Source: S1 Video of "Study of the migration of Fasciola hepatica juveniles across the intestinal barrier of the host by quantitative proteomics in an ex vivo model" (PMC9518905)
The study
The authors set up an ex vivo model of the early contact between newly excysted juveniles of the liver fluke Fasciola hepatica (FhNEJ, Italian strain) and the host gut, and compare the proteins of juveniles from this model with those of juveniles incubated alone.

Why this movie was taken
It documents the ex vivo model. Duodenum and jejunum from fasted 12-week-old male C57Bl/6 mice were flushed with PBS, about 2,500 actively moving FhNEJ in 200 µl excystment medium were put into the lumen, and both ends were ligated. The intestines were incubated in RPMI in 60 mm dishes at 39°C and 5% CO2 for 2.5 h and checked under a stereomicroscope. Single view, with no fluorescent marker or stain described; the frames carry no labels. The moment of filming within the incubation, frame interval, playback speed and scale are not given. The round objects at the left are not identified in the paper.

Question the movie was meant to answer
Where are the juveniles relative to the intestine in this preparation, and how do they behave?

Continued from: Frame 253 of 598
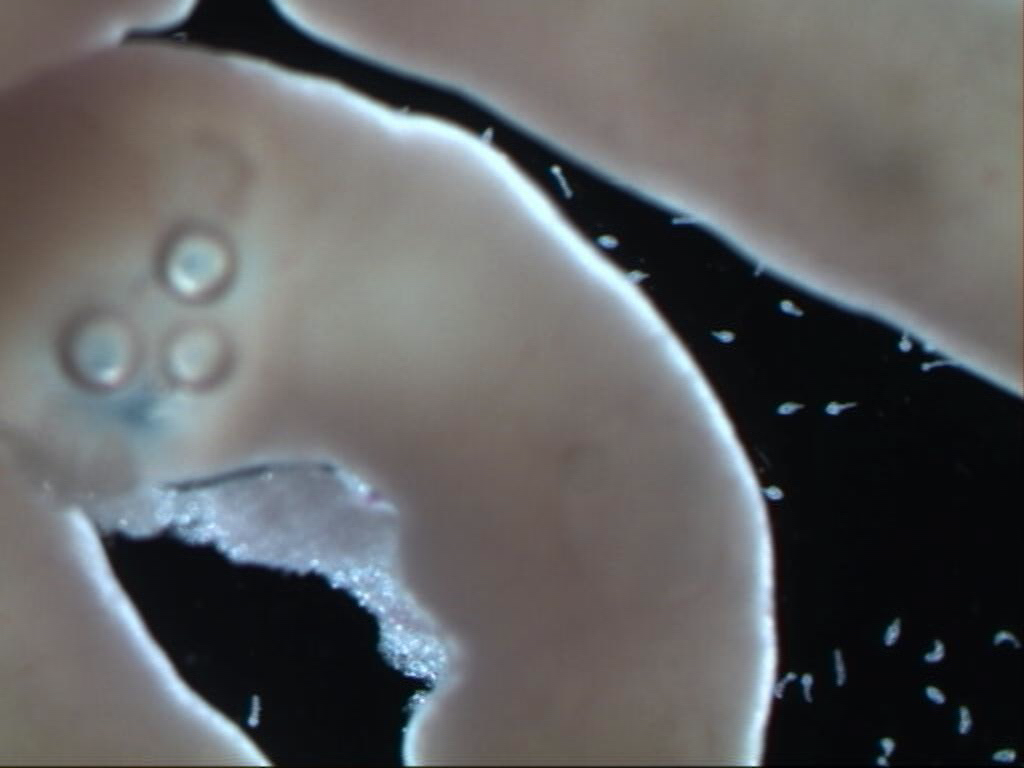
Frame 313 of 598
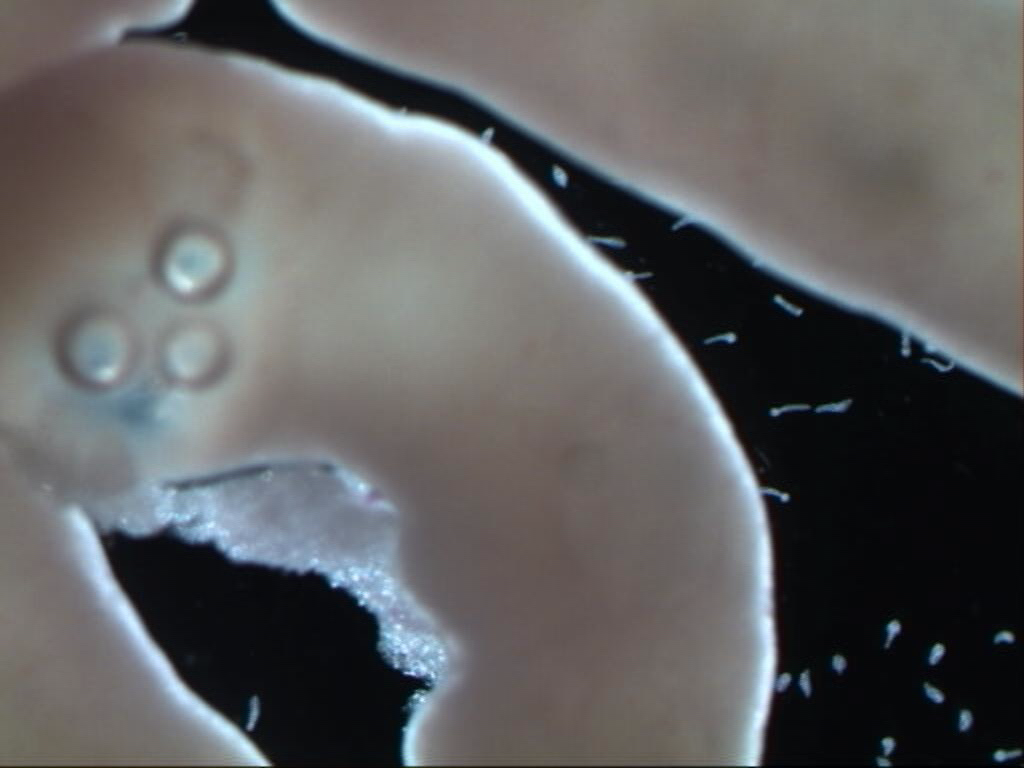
Individual juveniles appear to be running a repeating motor program. The free worm between the loops goes from a compact body to a tight horseshoe, springs into a rod, then gathers a knob at the end farther from the curved loop. This is nearly the sequence it followed before, with the same end swelling each time. The opening is quick compared with its previous reeling-in, as if circular muscle takes over abruptly once the one-sided longitudinal contraction relaxes.

Other worms also repeat themselves. The inner member of the outer pair extends and again knobs toward the curved loop, while the compact juvenile at the curved serosa stretches out and once more swells at its free tip. Each worm seems to keep its own swelling end, whichever way it faces, so a fixed body pole probably starts the longitudinal contraction.

Several distant worms shorten to ovals meanwhile, so phases remain independent. On the neighbouring serosa, a rod withdraws to a nub and reaches out again, and a tiny projection nearly disappears, favouring probing over exit.

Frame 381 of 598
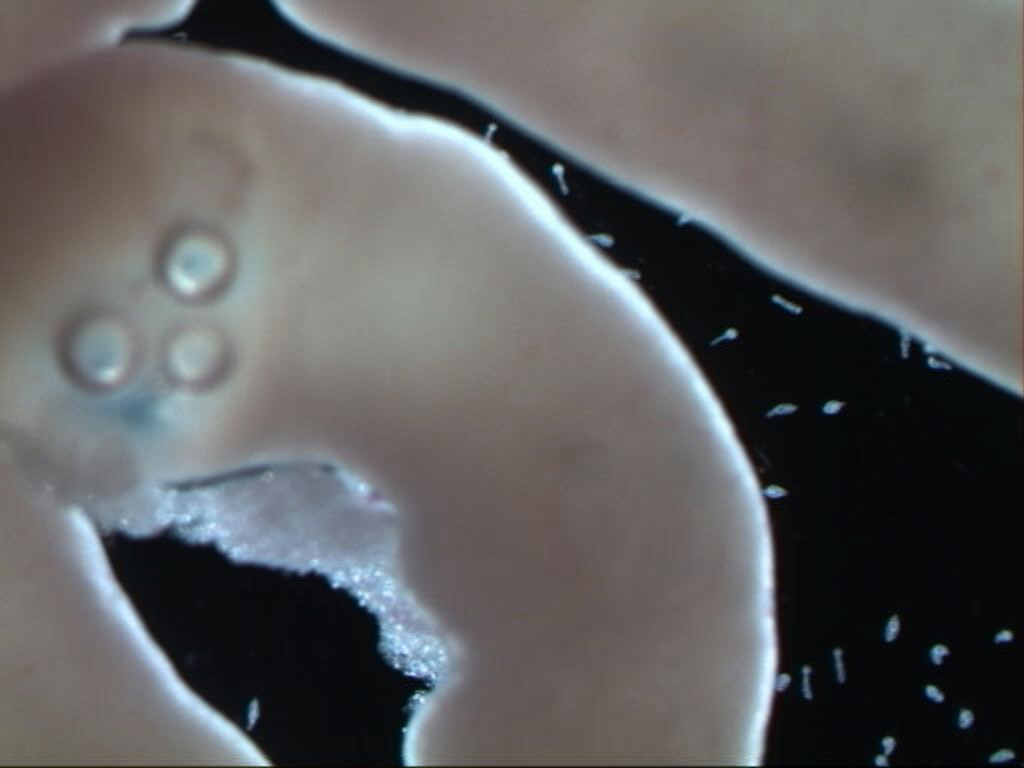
The juveniles now show something like a period: several complete a whole stroke and return to the shape they started from. The free worm between the loops shortens its tail, folds into a V, opens into an S-curve and then an arch, and again gathers its knob at the same end. A worm nearer the neighbouring loop goes from rod to pear to oval and back to rod. These two have been reaching full length every 60–80 frames, but the outer pair's inner member and the worm in the narrow gap take about 110. Different periods in the same medium point to a rhythm generated within each worm.

The halves of the cycle can be unequal. The free worm and the gap worm open in roughly half the time they take to shorten, whereas the worm near the neighbouring loop opens and shortens at similar speeds. The outer pair shortens for most of the interval, with the knobs still facing the curved loop.

At the curved margin, one rod retracts to a nub, reaching less far than in earlier strokes, while the body higher up extends farther than before. A projection opposite knobs up and then reaches out again. The curved loop also bulges slightly into the medium, so edges cover and uncover worms. None clearly emerges.

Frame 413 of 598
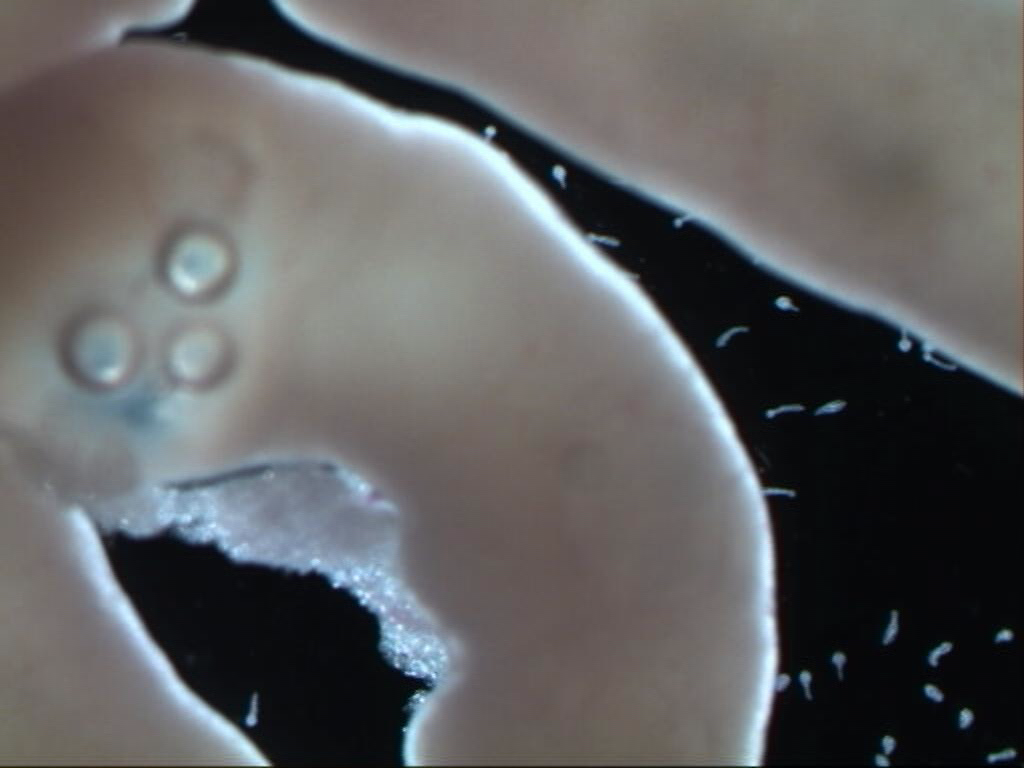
The juveniles continue to stroke independently, and the free worm between the loops shows that re-extension need not be abrupt. It reels in its tail around the usual knob, then passes gradually from pear to spindle to comma to arch, with no obvious folding first. The speed of opening therefore varies from stroke to stroke, probably with the balance of circular and longitudinal contraction.

The swelling end is more consistent. The inner member of the outer pair lengthens into a rod and again begins its knob on the side facing the curved loop, while its partner merely elongates. The worm nearer the neighbouring loop goes from rod to knob to compact body, as before.

On the neighbouring serosa, a nub reaches out, hooks over, then swells at its free tip while still joined to the edge by a thin stalk. High on the curved margin, the long-standing projection also knobs, its swelling now held clear of the wall on a stalk. Lower down, the juvenile that had been reaching less far each stroke has almost sunk behind the edge. These look like probing from a held or hidden base, with no clear exit.

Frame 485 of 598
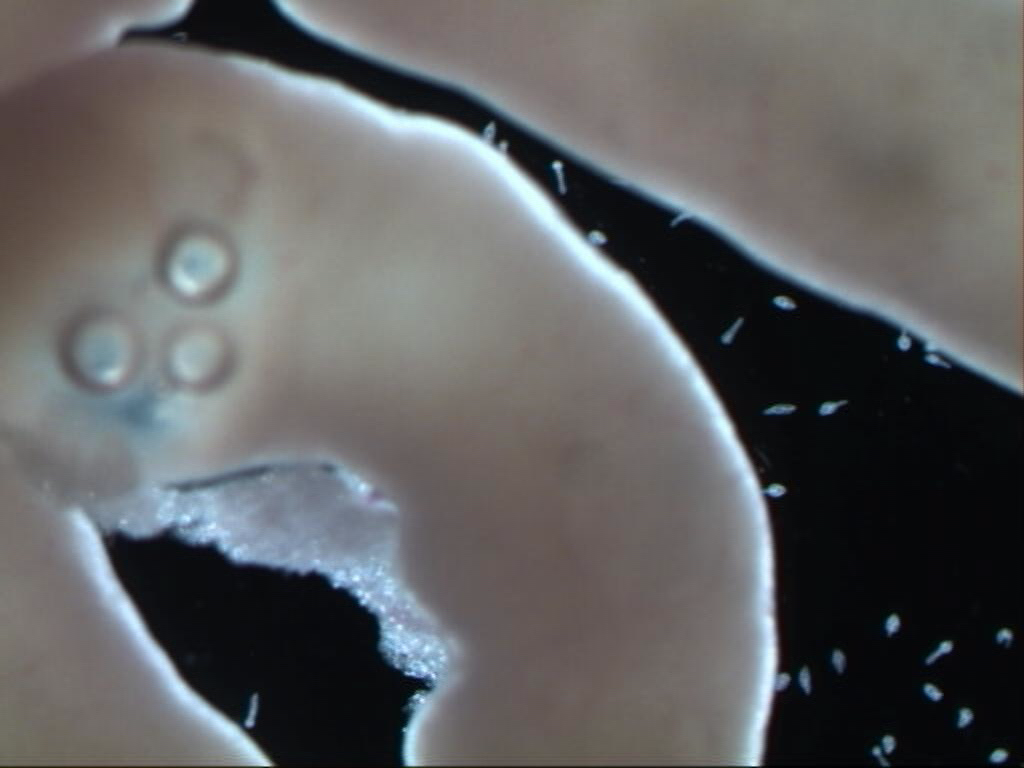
The juveniles reveal a link between shortening and re-extension: body mass passes along the worm. The free worm between the loops again gathers its usual knob at the end farther from the curved loop and reels in its tail. Once compact, it narrows at that same end while its bulk lies toward the curved loop, then opens into a nearly straight rod. Circular muscle probably takes over where longitudinal muscle had just contracted, like a peristaltic wave. In cultured juveniles, normal motility is scored as waves of circular contraction running from front to back (PMC4730779); if that holds here, the swelling end is the head.

The outer pair runs a similar stroke with a lag: the inner member goes from knob to spindle while its partner is only forming a knob, both knobs facing the curved loop.

At the curved serosa, two rods become compact, and the juvenile that had been sinking behind the edge is lost from view. Higher up, a second juvenile comes into view beside the long-standing one, first as a nub, then a hook with a swollen tip. A neighbouring serosal knob flattens, then reaches out as a hook. New arrivals at the edge could be emerging or sliding from behind it; no crossing is shown.

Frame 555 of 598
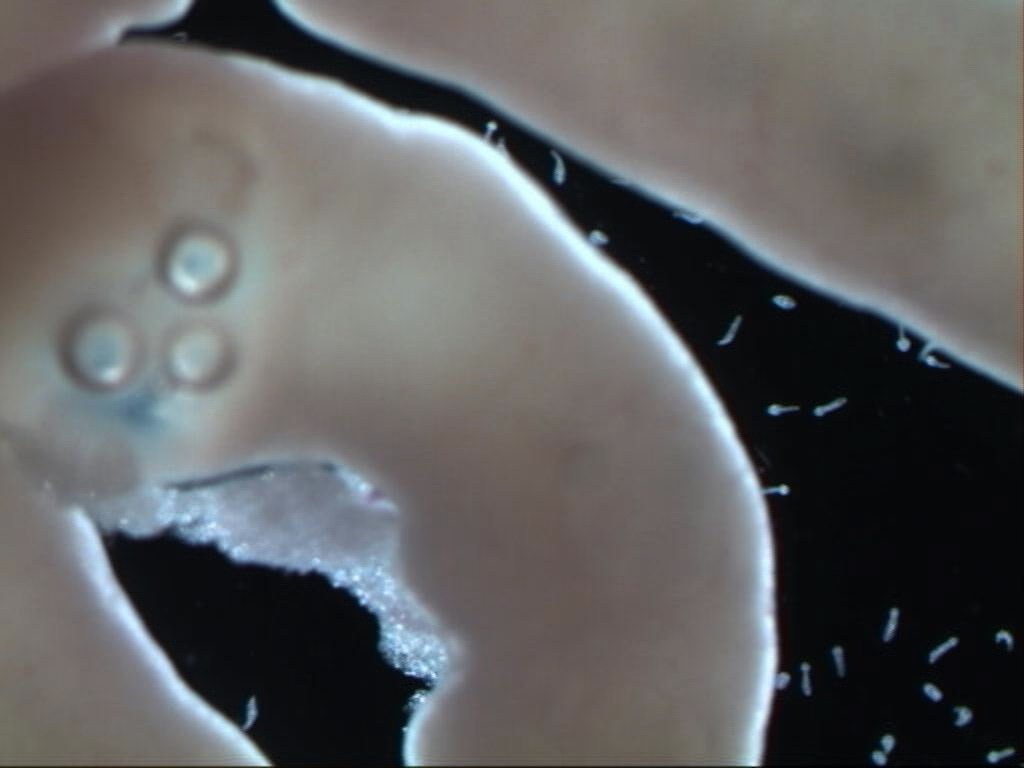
Most juveniles are still stroking in place, and worms touching the gut run the same sequence as free ones: extend, swell at one end, then shorten. The juvenile at the curved serosa stretches from an oval into a thin rod, then knobs at its free tip, as does one in the cluster along the neighbouring loop. Their thin ends stay at the serosa while mass collects in the medium, so this looks like reaching from a held base, not progress out of the wall. The two bodies high on the curved margin also stroke, one lengthening into a rod and knobbing while the other shrinks to a bump and reaches out again.

Two juveniles have stopped: the worm nearer the neighbouring loop, which had been cycling every 70–80 frames, stays a quiet oval, and so does one now resting against the curved serosa. The rhythm can therefore be switched off in single worms.

The free worm between the loops completes another rod, knob, comma and arch cycle, swelling at its usual end. The outer pair again knobs toward the curved loop, the outer member lagging. Several distant ovals lengthen too. The neighbouring serosal hook knobs, withdraws to a nub, then extends along the edge, favouring surface probing over emergence.

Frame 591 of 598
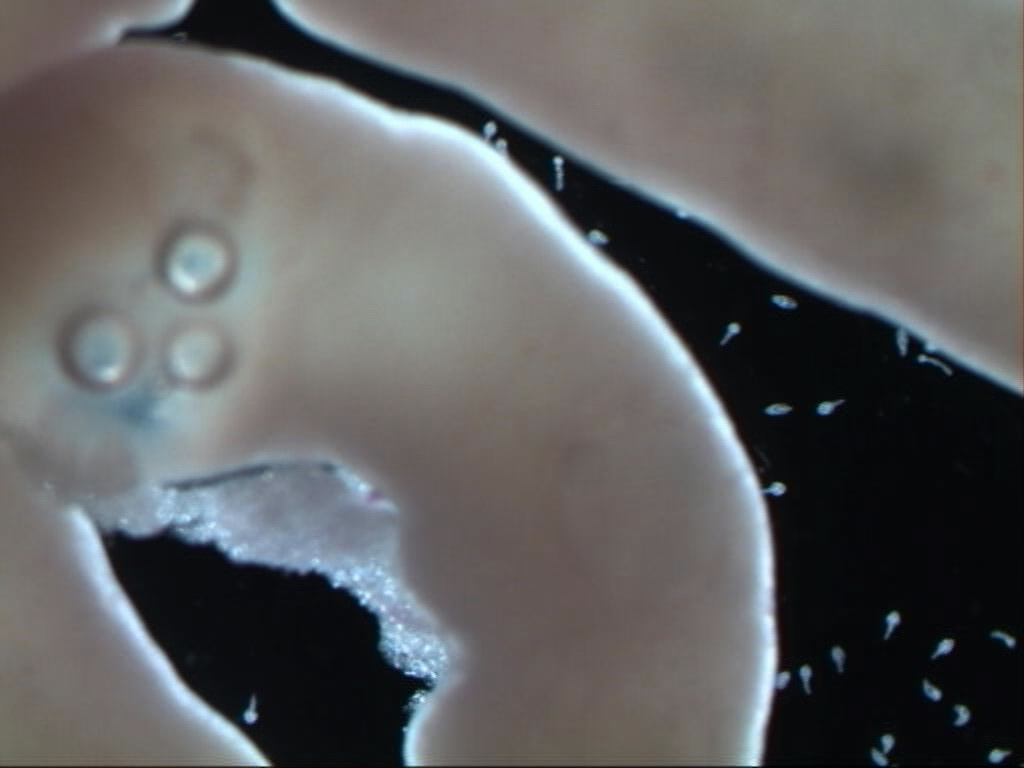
Many juveniles enter the shortening phase together here, but not as a synchronized population: in the cluster on the neighbouring loop, one knobbed worm spreads into a spindle while another draws out into a long arch, and two ovals hardly change. The free worm between the loops again swells at the end farther from the curved loop and reels in its tail. Several distant rods, the arch in the narrow gap and the lone juvenile in the inner space also form knobs. These knobs point in different directions, so a shared external cue is unlikely to set the swelling end.

The juvenile at the curved serosa shortens with its tail fixed: its knob moves toward the wall as its stalk shortens, supporting anchorage at the wall, perhaps by a sucker. Higher up, the second of the two bodies at that margin reaches out and knobs beside the first. The neighbouring serosal hook arches outward, then withdraws to a nub, as its loop begins to shift into the medium again and may partly cover it.

The movie thus shows live, exploring juveniles outside gut loops that shift slowly, but no completed crossing; their route out remains unobserved.

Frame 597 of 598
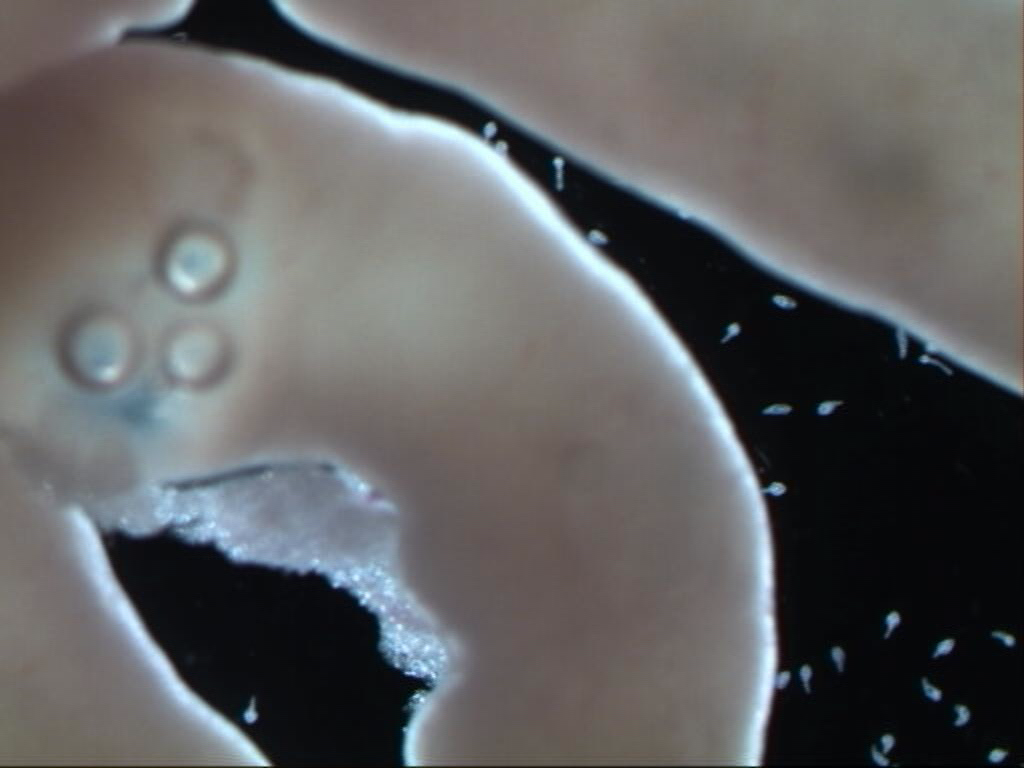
The juveniles barely advance through their strokes in this last short interval, but both halves of the cycle are still running in different worms. The free worm between the loops keeps reeling its thin tail toward the knob, as longitudinal contraction would do, and the knob stays nearly in place. In the outer pair, the inner member slims and lengthens slightly from its oval while its partner shortens its tail, so neighbours remain out of phase. The spindle in the cluster on the neighbouring loop also narrows, probably as circular muscle squeezes it. The nub on that loop's serosa flattens further against the edge, but the loop is shifting into the medium at the same time, so it may be covered as much as withdrawn.

The slow, small changes fit a gradual shift of tone between muscle layers, with no sudden jerk. The movie ends with motile juveniles outside the gut, active but making little headway, and no completed crossing in view.

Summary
Newly excysted *Fasciola hepatica* juveniles lie outside the ligated mouse gut from frame 1, in the medium and along the serosa, and most remain active through frame 597; no clock or frame interval is given, so I use frame numbers. Each soft-bodied worm cycles between long rod, knob with a thin tail, compact oval and bent or spindle forms. Circular muscle probably lengthens the body and longitudinal muscle shortens it, with one-sided contraction producing bends.

Each worm keeps its own rhythm: the free worm between the loops peaks in length every 60–77 frames, the inner member of the outer pair about every 110. In six worms followed throughout, every shortening swells the same end of that worm, and the bulk lies nearer the middle or the other end as it extends. Strokes can pause: one worm cycled five times, then stayed oval from about 440. Net travel is small; the outer pair ends about a third of an extended body length closer to the curved loop.

The gut is not motionless. The neighbouring loop shifts into the medium by about a fifth of an extended worm's length (about 115–168), slides back until about 575, then advances again; the curved loop moves less and at other times. No travelling constriction is seen.

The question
The movie answers this partly. It clearly places about two dozen living juveniles outside the intestine, free between the loops or touching the serosa, from frame 1 to frame 597. It also clearly shows their behaviour: independent elongation, bending and contraction with little net travel, and repeated reach and withdrawal at the serosa.

It does not show how they got out. Two bodies at the upper curved margin come increasingly into view (a nub from frame 1, a knob on a stalk by 413; a second faintly at 123 and clearly from about 450). They could be emerging or sliding from beneath the loop. Two others are lost: one at the curved serosa reaches less far each stroke and is gone by about 440, and one on the neighbouring loop is gone by about 550. Leakage at a ligature or through damage is not excluded. Worms within the wall or lumen are hidden, so the fraction that crossed is unknown.

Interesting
1. All six tracked worms swell at one fixed end during shortening, which suggests contraction starts at a fixed body pole. I am confident of the pattern, not of which end is the head. In cultured juveniles, normal motility is scored as waves of circular contraction from front to back (PMC4730779); the end that narrows first here is the swelling end, so it may be the head. Higher magnification with the oral sucker visible would test this.

2. Worms both appear and disappear at the serosal edges. They may be leaving or re-entering tissue, but creep beneath the gut is equally possible: a neighbour of the lost juvenile and the outer pair also creep toward that loop, while the free worm moves the other way. The loops' own shifts are too small to explain the loss at the curved serosa. Imaging from several angles, with killed worms and inert beads as controls, followed by histology, could separate these.

3. The gut shifts slowly without visible peristaltic rings while most worms stay vigorous. The shifts could be changes in smooth-muscle tone, fluid movement in the tied lumen or settling, and the clip may be too short to show contractions. If gut motility is reduced, crossing could be easier than in vivo; this is speculative. Recording contractility, tracer leakage and tissue viability alongside worm counts would test it.

